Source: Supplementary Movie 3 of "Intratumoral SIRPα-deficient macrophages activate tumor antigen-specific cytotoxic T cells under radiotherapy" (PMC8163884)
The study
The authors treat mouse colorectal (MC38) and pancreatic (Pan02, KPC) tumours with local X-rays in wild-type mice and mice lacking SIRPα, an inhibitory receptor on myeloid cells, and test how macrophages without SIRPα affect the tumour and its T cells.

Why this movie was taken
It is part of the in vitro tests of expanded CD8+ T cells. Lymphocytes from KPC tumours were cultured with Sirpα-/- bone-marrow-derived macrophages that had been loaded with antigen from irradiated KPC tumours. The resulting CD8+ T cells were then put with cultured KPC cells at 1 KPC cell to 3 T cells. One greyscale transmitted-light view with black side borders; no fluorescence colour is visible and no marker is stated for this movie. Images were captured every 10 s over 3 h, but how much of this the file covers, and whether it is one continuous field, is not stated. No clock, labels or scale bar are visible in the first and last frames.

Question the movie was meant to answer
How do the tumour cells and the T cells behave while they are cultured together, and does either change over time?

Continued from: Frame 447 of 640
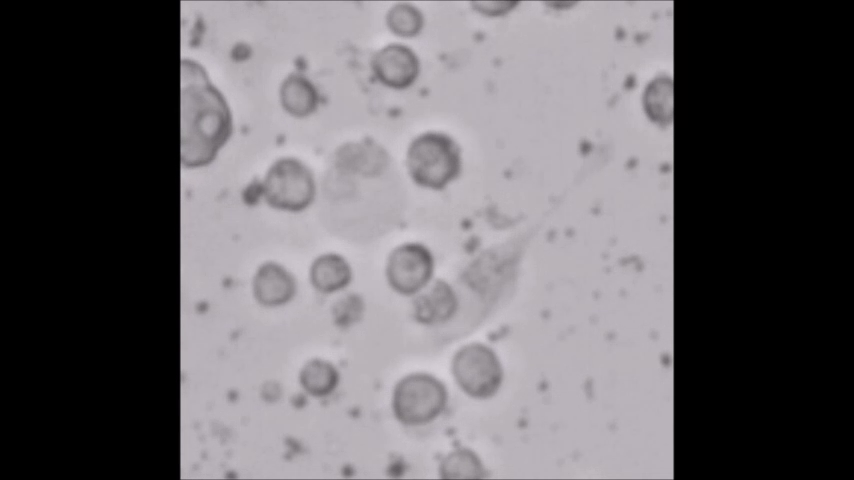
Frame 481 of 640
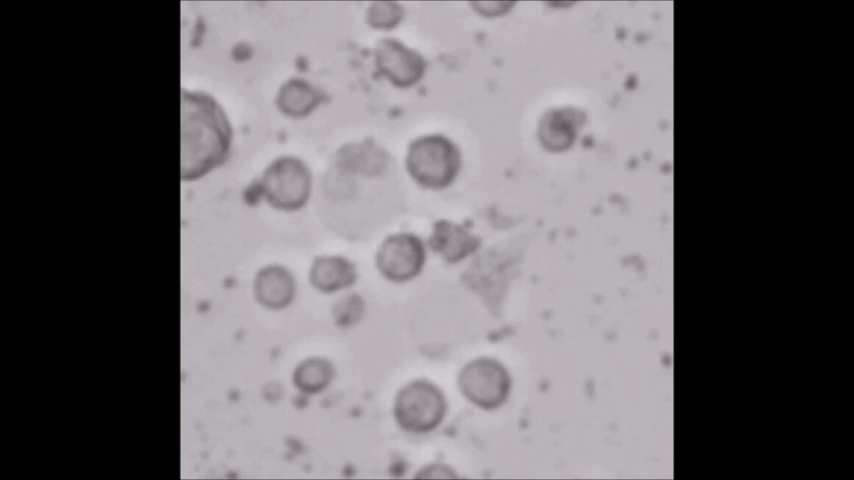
The second tumour cell finishes collapsing into a ghost like the first. Its remaining spindle outline disappears early, its long process fades away, and a pale, nearly transparent balloon spreads from the old rear of the body, leaving a grainy triangular remnant still in place. Probably membrane freed from the cortex is inflating as cytosol leaks out, while nucleus and cytoskeleton stay stuck down. The two corpses reached this state by different routes, so a swollen envelope alone does not identify the trigger.

The crenated partner is dislodged as the balloon expands and comes to rest against a round neighbour near the remnant. There it becomes darker and more jagged, reshaping its lobes, which fits a lymphocyte still ruffling, though a blebbing, injured one is possible.

A ruffled cell crawls in from beyond the dead cell's vanished process, passing a particle without engaging the corpse. The large edge cell draws in its lobe and loses its ring-like contour, so its blebbing remains reversible and it has not lysed.

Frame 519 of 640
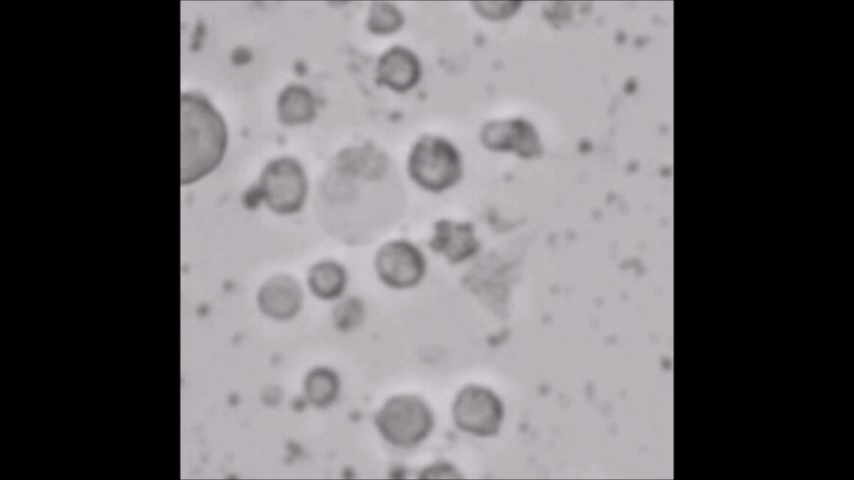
With both central tumour cells dead, one lymphocyte still crawls while most of the others are rounded and almost still, and no new attack develops. The ruffled newcomer advances toward the large rounded cell near the first corpse, leaving its particle behind. A compact body leads and a paler, changing lobe trails, like a lymphocyte's contractile rear (uropod), before it ends elongated and two-lobed. It has not touched that neighbour or either corpse.

The two cells beneath the second corpse draw almost together midway, then part, so no stable contact forms. One ends paler with a small point on its outer side, and a round cell farther off also pales and broadens slightly. Early membrane leakage is possible, but a focus change could look the same.

The crenated partner keeps the same distinct knobs. That unchanging knobbly shape favours an injured, blebbing lymphocyte over my earlier suggestion of active ruffling; its fixed position says less, since intact-looking neighbours hardly move either. The large edge cell is smooth again, supporting reversible blebbing. The second corpse's balloon fades further, while its grainy remnant stays anchored.

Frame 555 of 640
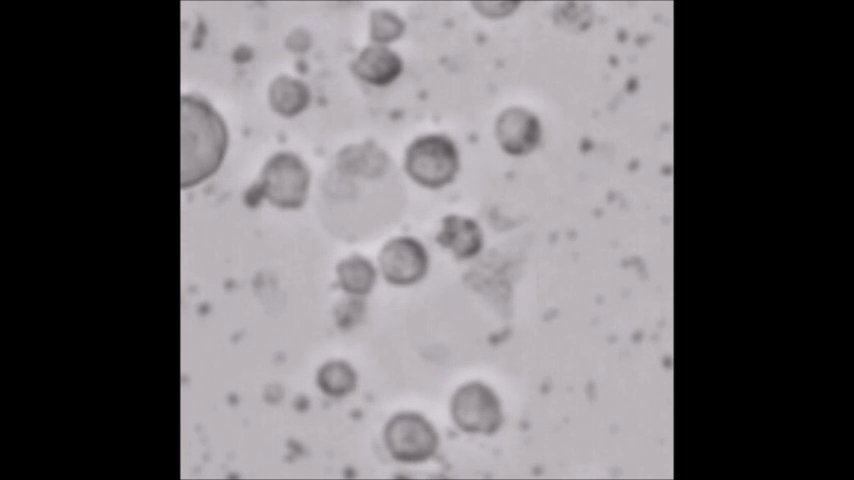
A third cell now loses its membrane barrier. The pale, smooth round cell on the outer side of the small cells, flagged earlier for possible leakage, keeps its outline until frame 531, then is gone by 533, leaving a faint grainy patch. So sudden a loss of contrast fits cytosol escaping through a ruptured membrane. A small neighbour comes up against it just before, then shifts away to the round cell near the crenated lymphocyte. That could be a hit, but the cell was already pale, so it was probably dying earlier. It may be a lymphocyte or a detached tumour cell. Just before this, a rounded cell cut off by the field's edge beneath the second corpse gives way to small dark fragments; that may be another death, but most of it lies out of view.

By contrast, the paled cell with a point beneath the second corpse regains a sharp rim, so its paling was not leakage. The ruffled newcomer abandons its approach and rounds up, touching neither corpse. The crenated lymphocyte remains knobbed, still favouring injury, and both tumour remnants stay in place. The large edge cell remains smooth and unlysed.

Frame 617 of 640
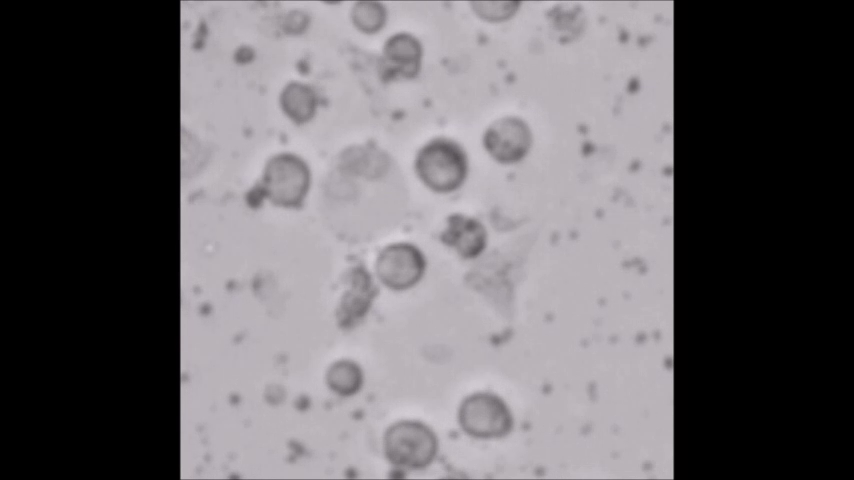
The very large edge cell, probably a loosely attached KPC cell, now loses its membrane barrier. It bulges again, with an overlapping inner contour, then becomes smooth and paler and collapses between about frames 585 and 591 into a swollen, nearly transparent envelope around a grainy remnant, like the other two corpses, before fading to a faint patch. That is lysis rather than drift out of view. Its smooth outline, which I took as support for recovery from blebbing, evidently did not mean survival. No T cell touches its visible part at the end. At least two had climbed onto it near the start, but that was some 500 frames earlier, so T-cell killing remains an inference.

The small cell near the round neighbour of the crenated lymphocyte ruffles, compacts, then stretches over a pale body beside it and ends knobbly and granular. Probing or early injury could explain this. The lymphocyte that has lingered by the first corpse's old process remnant pulls away from a companion, stretches, then rounds up with a ragged tail, so some motility persists. The ruffled newcomer, in contrast, stays round beside the large cell it had approached and becomes granular. The crenated lymphocyte and both central remnants scarcely change.

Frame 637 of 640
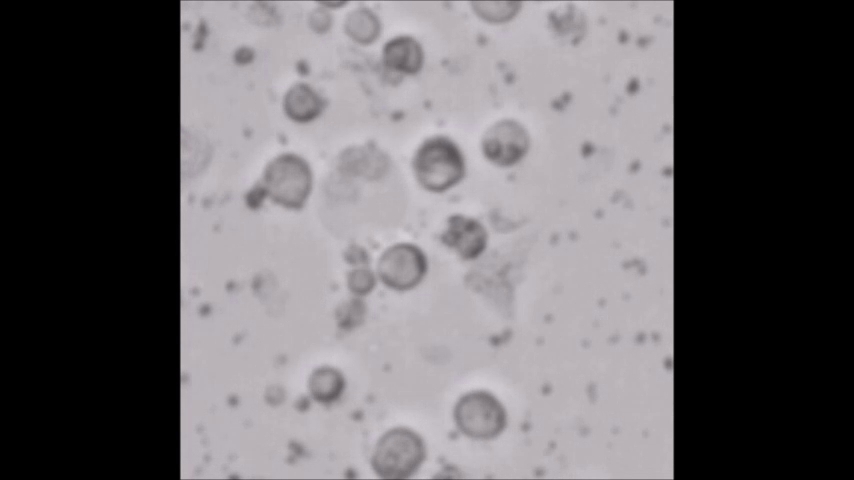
The small cell beside the crenated lymphocyte's round neighbour now splits in two. It first smooths into an oval overlapping the pale body it had stretched over, then pinches into lobes and, by about frame 635, has become a sharply rimmed round body and a smaller granular one. The pale body re-emerges below them looking much as it did before, so the chain of three is one cell's two pieces plus an old neighbour. This favours early injury over the probing I also suggested: in apoptosis, contracting cortex can divide a cell into membrane-bound fragments, and the sharp rim suggests one still holds its contents. A lymphocyte pulling away from an already dying partner could look similar, and its identity is uncertain.

Elsewhere, the ragged-tailed cell draws most of its tail in and becomes compact, so cortical remodelling persists. The balloon and grainy remnants of the two central tumour cells hardly change, with neither recovery nor clearance visible. Their loss during coculture is clear, but without markers or a T-cell-free comparison this movie cannot assign it to T-cell killing.

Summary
CD8+ T cells normally kill by crawling over a target, recognising peptide-MHC and delivering granules or Fas ligand. Here, small cells, presumably T cells, crawled in quickly during the first 80 or so frames and met all three large, presumably KPC, cells, then mostly rounded up and slowed. Times are frame numbers, because the file's coverage of the 3 h is unstated; at one frame per 10 s, 640 frames would be about 107 min.

The upper tumour cell had a lymphocyte on its process from about 51. It tightened into a spindle by 167, lost its anchorage and rounded up by 195, blebbed by 227 and lysed from about 241. A swollen envelope with a grainy remnant then persisted to 637. The lower one carried a partner from frame 1 but stayed anchored until about 439, when it abruptly lost contrast and ballooned. Both changes fit loss of the membrane barrier. A pale round cell vanished between 531 and 533. The large edge cell, which T cells had climbed onto from about 31, bulged repeatedly and reversibly from about 371 and lysed between 585 and 591. A small cell split in two by 637.

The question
The movie answers this partly. Both behaviours change. All three large cells look intact in frame 1 and all are ghosts by 591, and none recovers by 637. T cells start polarised and fast: their typical step per two frames falls to about a quarter within roughly 100 frames and lower still later, and most become round. Contacts range from brief touches to one lasting from 1 to 447, and most first contacts with the large cells come in the motile phase. A few cells still crawl or probe late, no sustained gathering on corpses appears, and some small cells later look injured.

The movie does not show that T cells caused the deaths. No lymphocyte was attached at the first rupture, the second followed both a lasting and a recent contact, and the third came long after its visible contacts. Identities rest on shape, few targets are visible, and no T-cell-free or wild-type-macrophage comparison is shown; the study's two other T-cell movies also lack one.

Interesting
The T cells stop crawling before any of the large cells dies. The same slowing occurs over a similar number of frames in the study's two MC38 cocultures, and it includes cells touching nothing, so a shared condition may matter as much as antigen. In other work, cooling below 32 °C makes T cells round up and stop (PMC13147160), and lactic acidosis also impairs killing and motility (PMC7753121). The slowing is well measured; its cause is a guess. Logging temperature and pH, with T cells filmed alone, would test it.

Damage may have been delivered early and shown late. In other work, solid-tumour cells add up sublethal hits from several T cells and die if about three arrive with gaps under 50 min (PMC8410835). Multiple contacts here fit that, but no hit is visible. A calcium reporter in the targets and perforin-deficient T cells would tell.

The two spindle-shaped tumour cells reached similar ghosts by different routes: slow detachment and blebbing (195–257) versus sudden lysis while anchored (439–447). This could mean apoptosis turning lytic, through gasdermin E cleaved by caspase-3 or granzyme B (PMC7794676), versus direct membrane damage. I am confident of the difference, but not of the mechanism. The first envelope then stayed ballooned to 637, as cells do when NINJ1-driven rupture is blocked (PMC9754625), or simply because no phagocyte cleared it. A caspase-3 reporter, a membrane-impermeant dye and NINJ1 imaging would help.

